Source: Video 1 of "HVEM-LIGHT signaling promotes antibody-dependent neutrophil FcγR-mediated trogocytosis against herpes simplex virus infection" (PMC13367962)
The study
The authors ask which immune cells act on HSV-infected cells coated with antibody, by what mechanism, and whether the receptor HVEM, its ligand LIGHT and the antibody receptor FcγRIV matter, using mouse and human cells and knockout mice.

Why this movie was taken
It is the wild-type condition of a set of three; the other two use Hvem-/- and FcγRIV-/- neutrophils. Vero cells infected overnight with HSV-2 were labelled with DiI (membrane dye, green) and calcein-AM (cytoplasmic dye, red, used to monitor target cell death), coated with immune serum from mice given the ΔgD-2 vaccine, and mixed with wild-type mouse neutrophils, five per target. No neutrophil label is described. The grey background appears to be transmitted light. Single panel, 20× objective, one frame every 30 s, starting 15 min after mixing, played at 10 frames/s; no clock or scale bar is visible in the frames supplied.

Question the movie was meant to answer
How do wild-type neutrophils and antibody-coated infected cells behave together, and do the location or brightness of the membrane and cytoplasmic dyes change over time?

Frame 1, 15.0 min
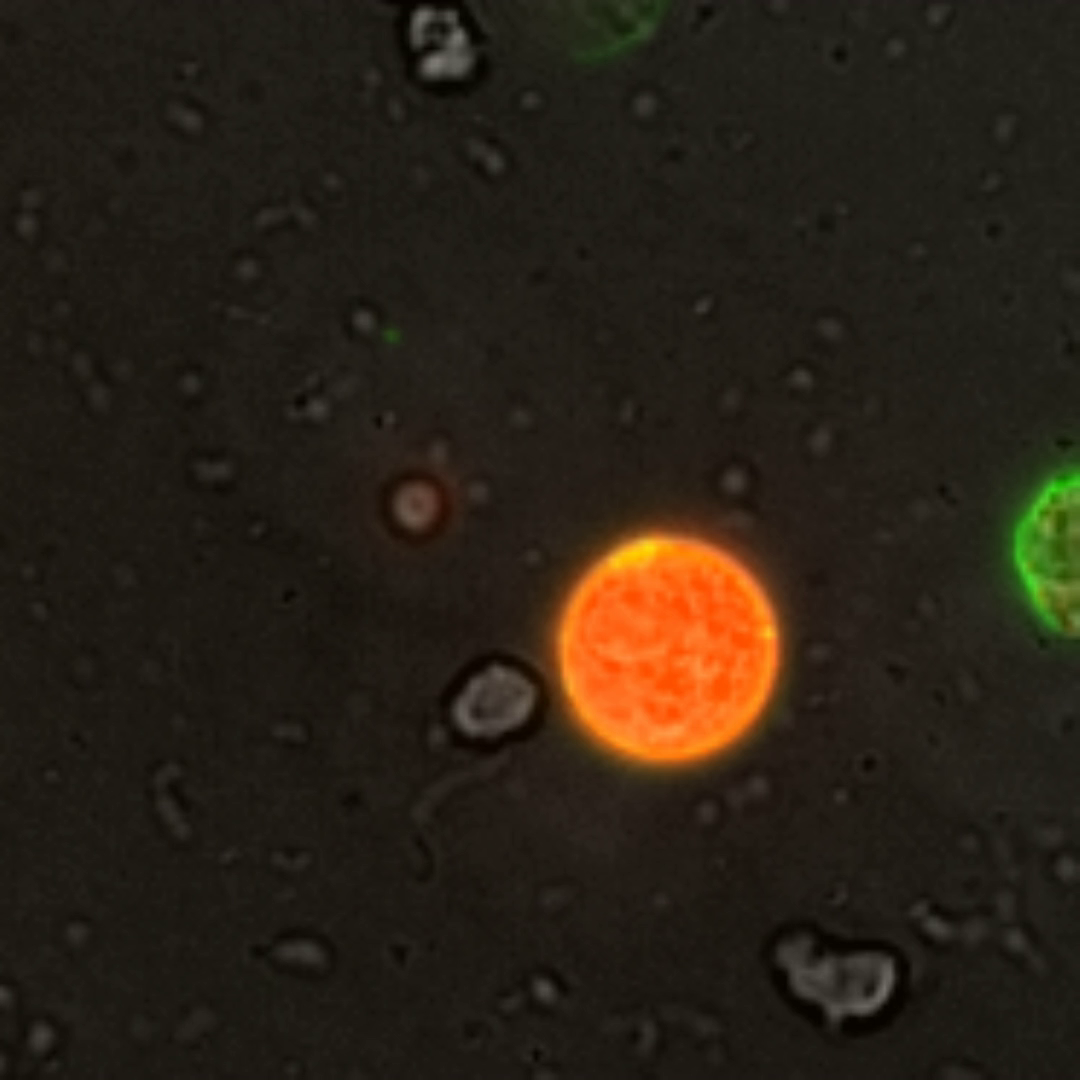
The system pairs an HSV-2-infected Vero cell, a kidney epithelial target displaying viral glycoproteins, with mouse neutrophils that can read the serum IgG bound to those proteins. In other work, neutrophil Fcγ receptors clustered by IgG signal for adhesion and cytoskeletal remodelling, leading to killing of the target, phagocytosis, or trogocytosis, in which bites of membrane are torn away. The two dyes help separate these outcomes: calcein is trapped by an intact plasma membrane and escapes when it ruptures, while DiI stays in lipid and would travel with any membrane a neutrophil removed. This wild-type run is the reference for neutrophils lacking HVEM or FcγRIV.

At 15 min the central target still has an intact membrane, since calcein fills its cytoplasm and DiI is strongest at its rim, with a denser patch on one side. It is round, as expected for an infected or detached cell. A neighbouring target keeps DiI but has little calcein, so it has probably already leaked, or loaded poorly. The small unlabelled cells, less than half the target's diameter, are probably neutrophils. One lies almost against the central target without clear attachment, and another has an irregular outline that suggests active shape change. None yet carries obvious target dye.

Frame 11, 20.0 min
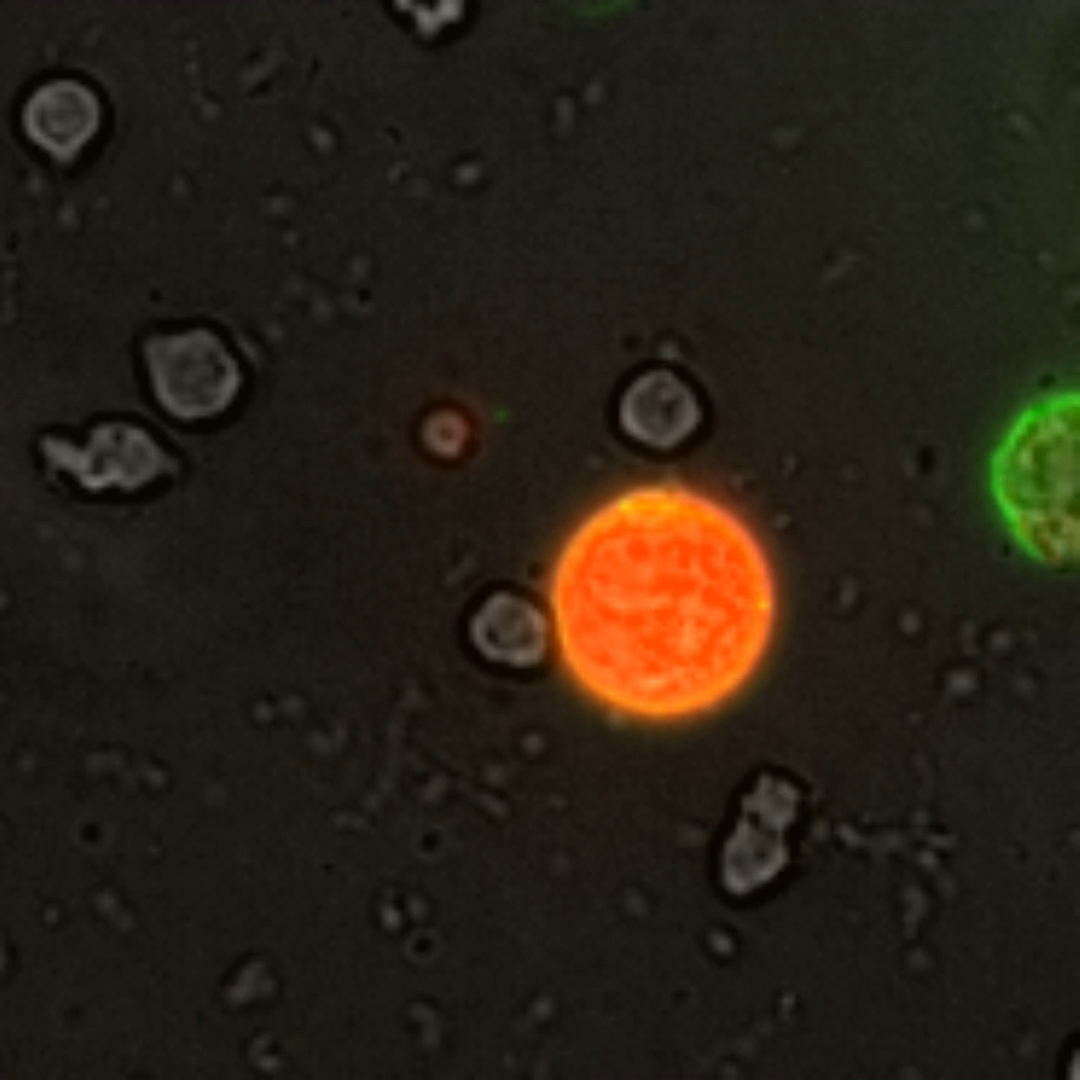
The neutrophils are now recruiting onto the target, and the first one has made contact. The cell that lay beside the central target closed the gap by about 16.5 min and has stayed at or within a sliver of the rim, so adhesion looks tentative; it has not spread along the target. Probably its Fcγ receptors are sampling surface IgG, but chance collision could bring it this close.

More neutrophils sink out of suspension onto the substrate, one stopping just short of the target. Another sends out spiky protrusions within about 30 s of landing, while others stay round, so they differ in activation. The irregular neutrophil keeps remodelling its outline and has crawled roughly half a target diameter nearer, consistent with actin-driven migration, perhaps chemotaxis.

The target still holds its calcein and round shape, and no neutrophil has visibly acquired DiI or calcein. Contact has therefore preceded any detectable membrane removal or lysis.

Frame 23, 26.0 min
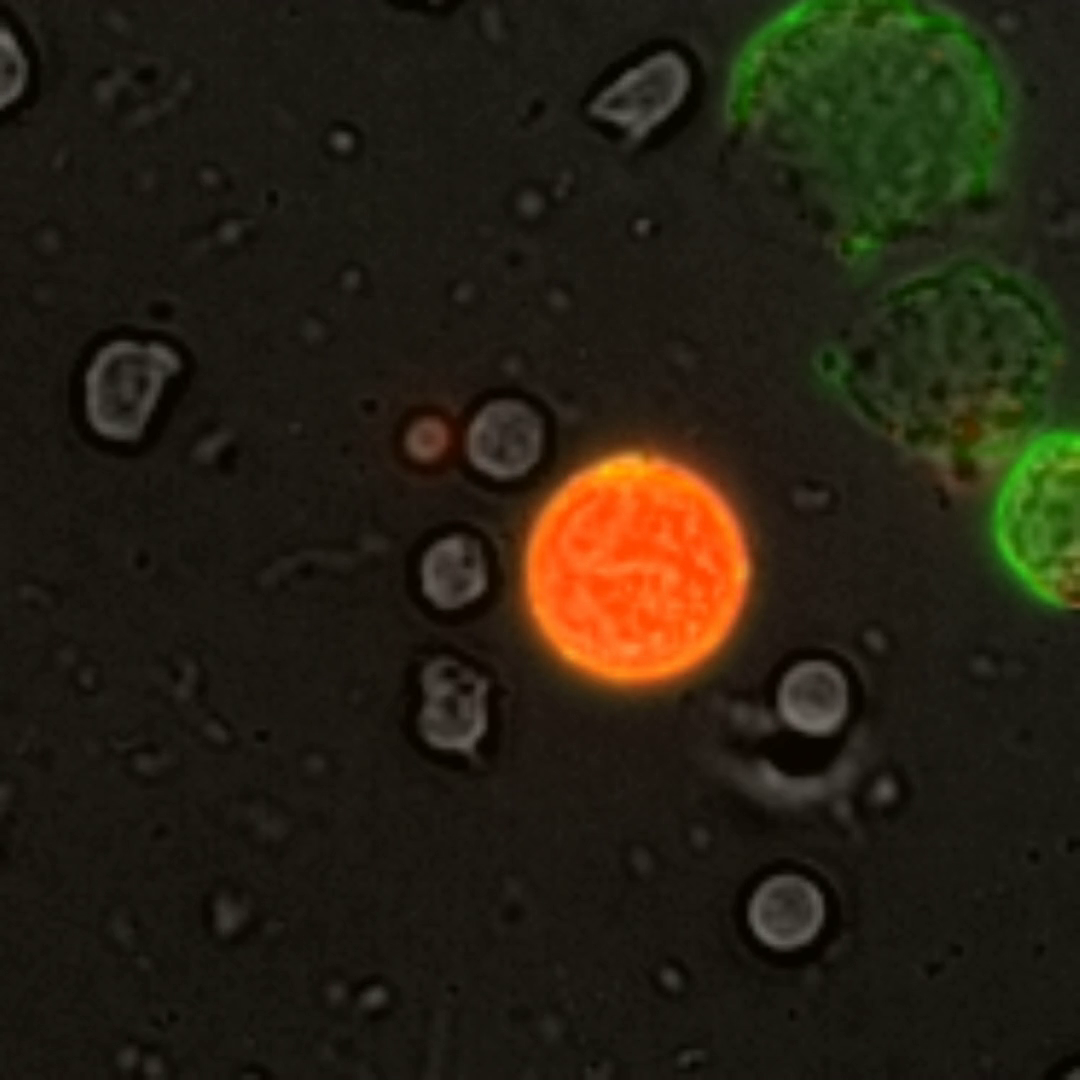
The neutrophils are touching the infected cell and letting go again, so recognition has not yet become stable, spread adhesion. The first neutrophil, which the previous note called tentatively attached, separated by about 22 min and now sits clear of the rim. The irregular neutrophil crawled beneath the target, reached its rim with a protrusion at about 23–24 min, then withdrew and moved off. Probably too few Fcγ receptors were engaged to hold either cell, though random crawling could produce the same brief contact. The target keeps its calcein and DiI rim, and neither neutrophil carries visible dye away.

A third neutrophil has moved from the target's edge to beside a small calcein-bearing body, perhaps a cell fragment, without engulfing it. The new arrivals differ in activation: two that settled beside the target stay round, while one that landed next to a ruptured target at 22 min was elongated with a trailing process by 22.5 min.

Two large, ragged, DiI-positive targets with almost no calcein settled into view at about 21 min. Their membranes have probably already ruptured, but they arrived that way, so these neutrophils cannot be credited with killing them.

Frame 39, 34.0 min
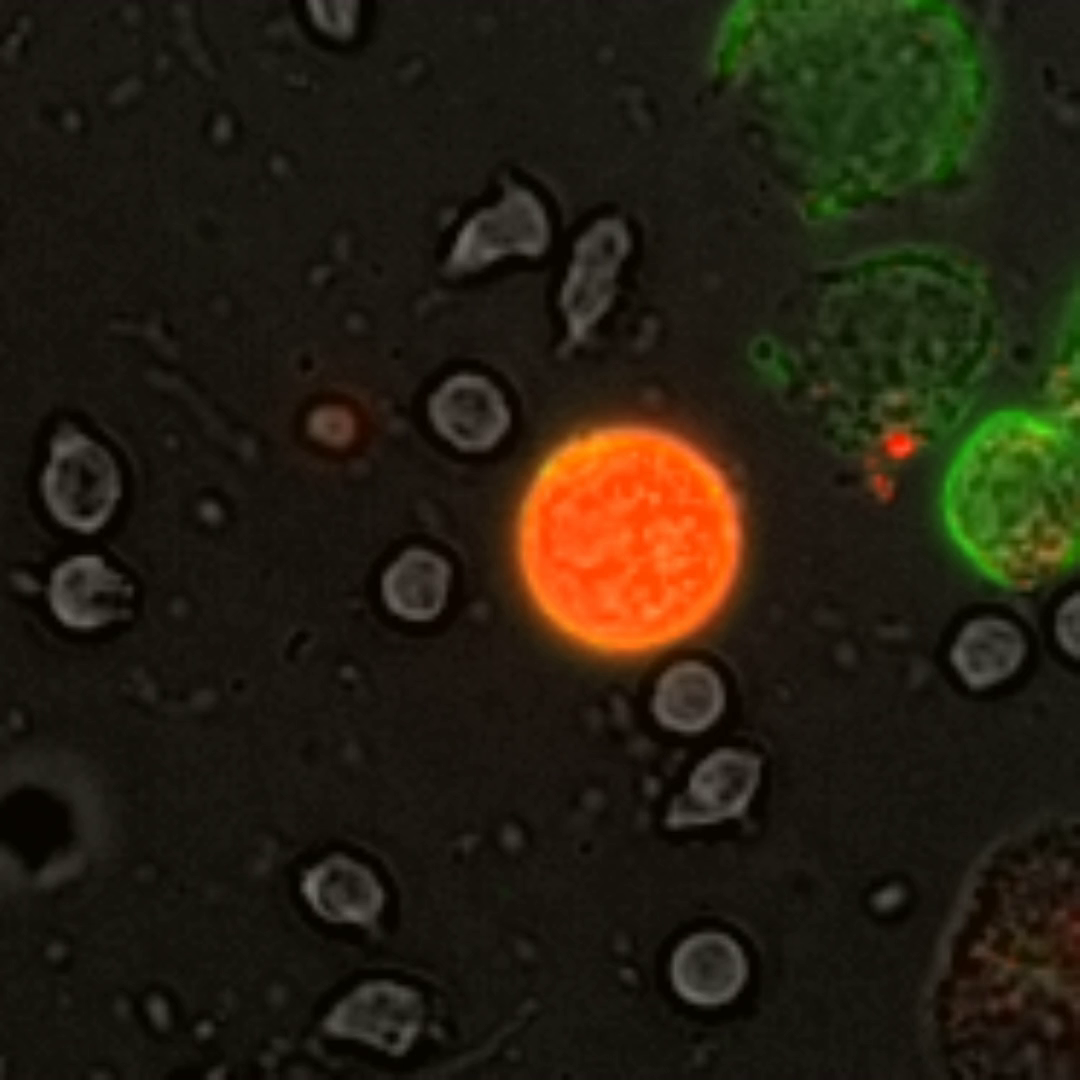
The neutrophils are becoming more motile, yet they still treat the infected cell as something to probe rather than hold. A newly seen neutrophil pressed a narrow process against the target's upper rim at 30 min, then had detached and moved away by 31.5 min. A round neutrophil reached the lower rim at about the same time and has stayed close while shifting beneath the target, without flattening onto it. IgG engagement may be too weak or too brief for firm adhesion, though this movie cannot distinguish that from chance encounters.

New arrivals still differ in activation: two cells were already elongated or pointed within about 1.5 min of settling, probably through actin remodelling, while another remained round.

The central target retains calcein and its DiI rim, and no neutrophil visibly carries dye. The third neutrophil separated from the calcein-bearing fragment without engulfing it. Calcein-bright spots condensed or came into focus on an already ruptured target at 33.5–34 min, with no visible neutrophil touching them.

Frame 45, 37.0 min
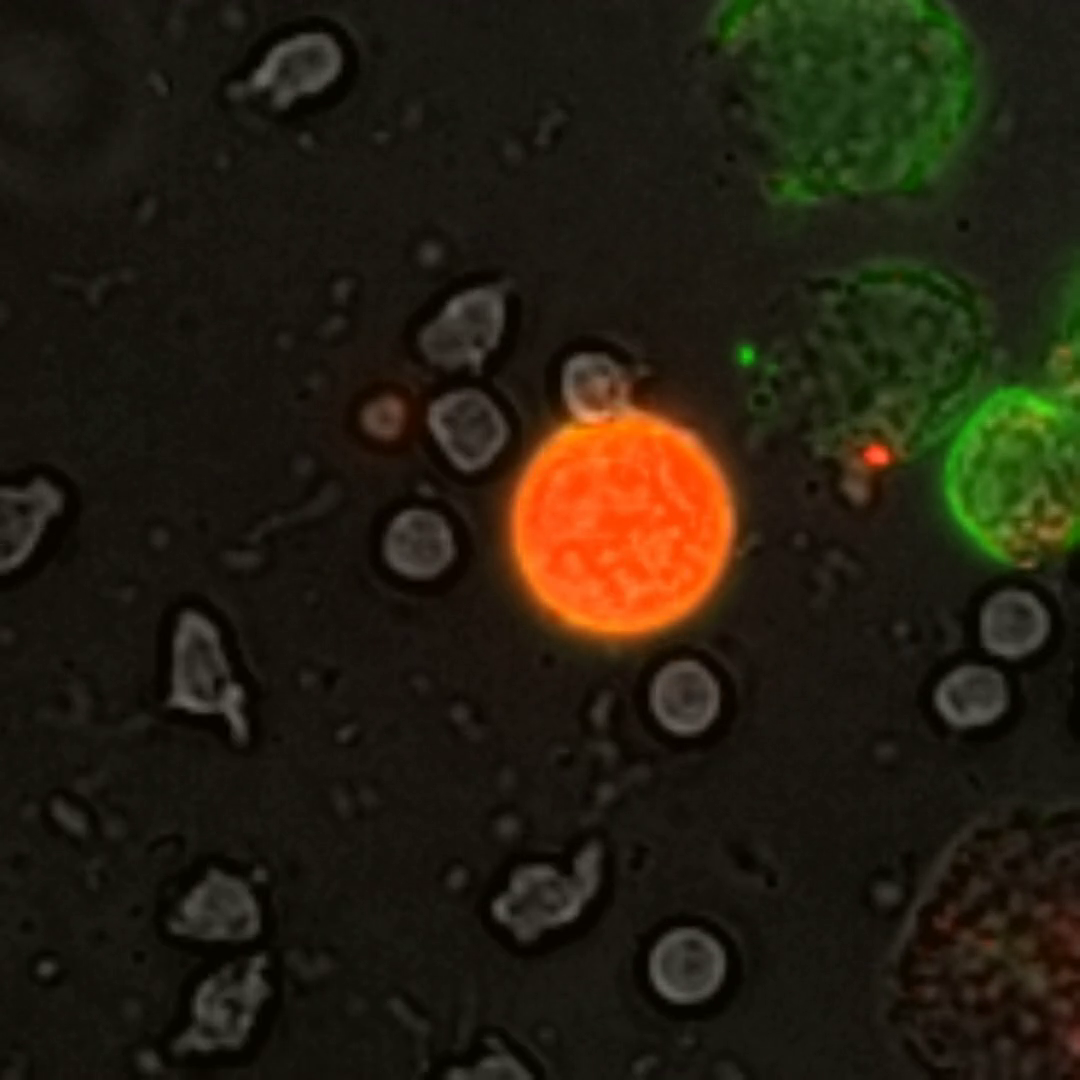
A crawling neutrophil now makes the closest engagement yet with the infected cell. From just above the target it pushed out a broad protrusion at 35 min, turned briefly sideways, then advanced to touch the rim by 36.5 min. By 37 min it has rounded up and slightly overlaps the rim. Moving from polarised crawling to a compact, pressed contact fits Fcγ receptors gripping surface IgG and redirecting actin toward the target, though the receptors are not visible here and half a minute of contact does not prove firm adhesion.

This neutrophil has a faint warm tint on its target-facing side. That could be early dye acquisition, but glow from the overlapping target would look the same; dye persisting after separation would be stronger evidence. The target keeps its calcein, so its membrane has not ruptured.

Activation remains uneven: a second crawler has reached a neutrophil beside the target, and others keep changing shape and migrating, while the round cell below the target has not spread and now sits clear of the rim.

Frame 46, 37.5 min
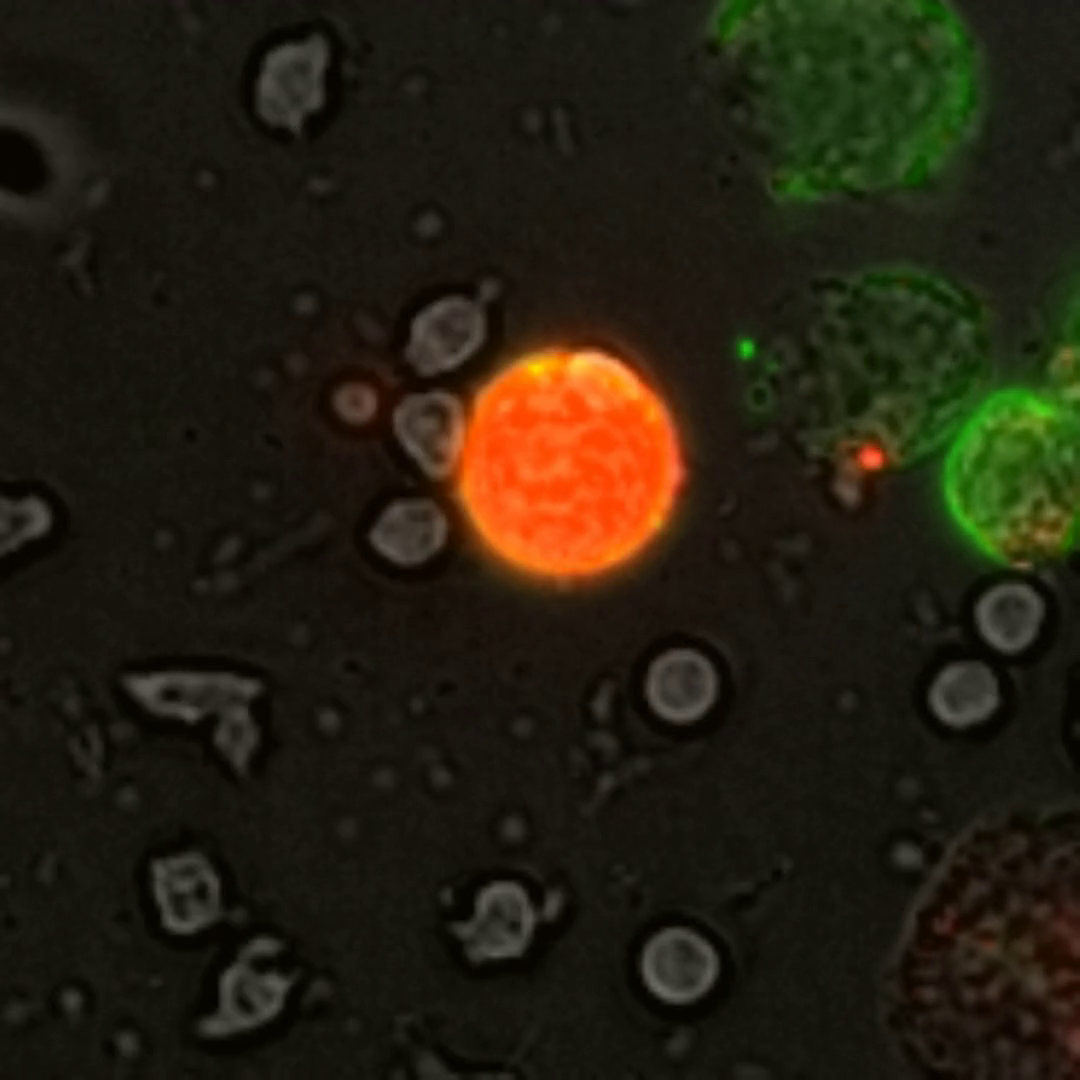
The infected cell has been drawn onto the neutrophil that touched it, the first sign of a mechanically strong contact. In 30 s the target shifted by about a third of its diameter toward that neutrophil, while nearby round cells barely moved, so stage drift or bulk flow is unlikely. The neutrophil stayed almost in place and now appears within the target's outline as a pale, rounded zone just inside the upper rim. It probably gripped surface IgG through Fcγ receptors and pulled with actomyosin, moving a loosely attached target; rolling or a push from an unseen cell could also contribute.

The target's advance also closed the gap to a neighbouring neutrophil, which was displaced away and now lies flattened along the rim, perhaps passively. The previously round cell below it has become angular, suggesting activation.

DiI is patchier near the engaged neutrophil, through membrane gathering or target rotation. Calcein remains bright, so the target has not lysed. Overlap still prevents any test of dye transfer.

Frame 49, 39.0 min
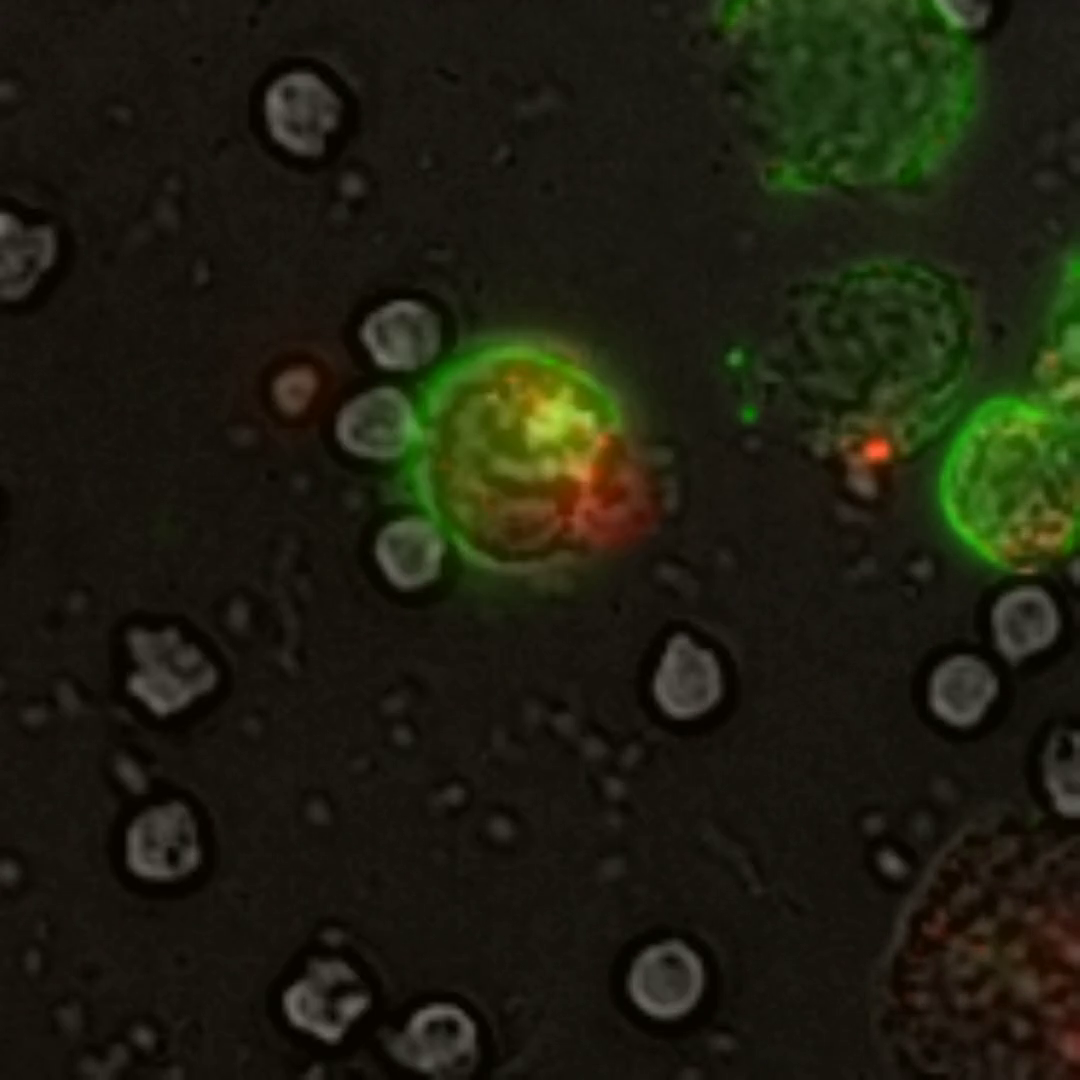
The infected cell has now died by membrane rupture: its calcein stayed bright through 38.5 min, then at least two-thirds of it was gone by 39 min. Loss of a small trapped dye within 30 s means a large breach rather than slow leakage. DiI still outlines much of the cell, but its rim is interrupted where a calcein-tinged body bulges out, on the side away from the three neighbouring neutrophils. This is probably cytoplasm escaping, or a bleb, at the breach.

DiI is now brightest in a patch where the engaged neutrophil lay, brighter than the remaining rim. That patch was not evident there in the minute before rupture. Membrane has probably gathered at the contact, or the neutrophil has taken some, though folding of the collapsing target and unmasking by calcein loss could add to it.

Rupture came about 2.5 min after the close contact began, while a second neutrophil stayed pressed to the opposite rim. That timing fits antibody-dependent killing, perhaps by tearing membrane, but viral damage or light stress could also cause it. The three neighbouring neutrophils show no clear internal DiI, so trogocytosis remains unproven.

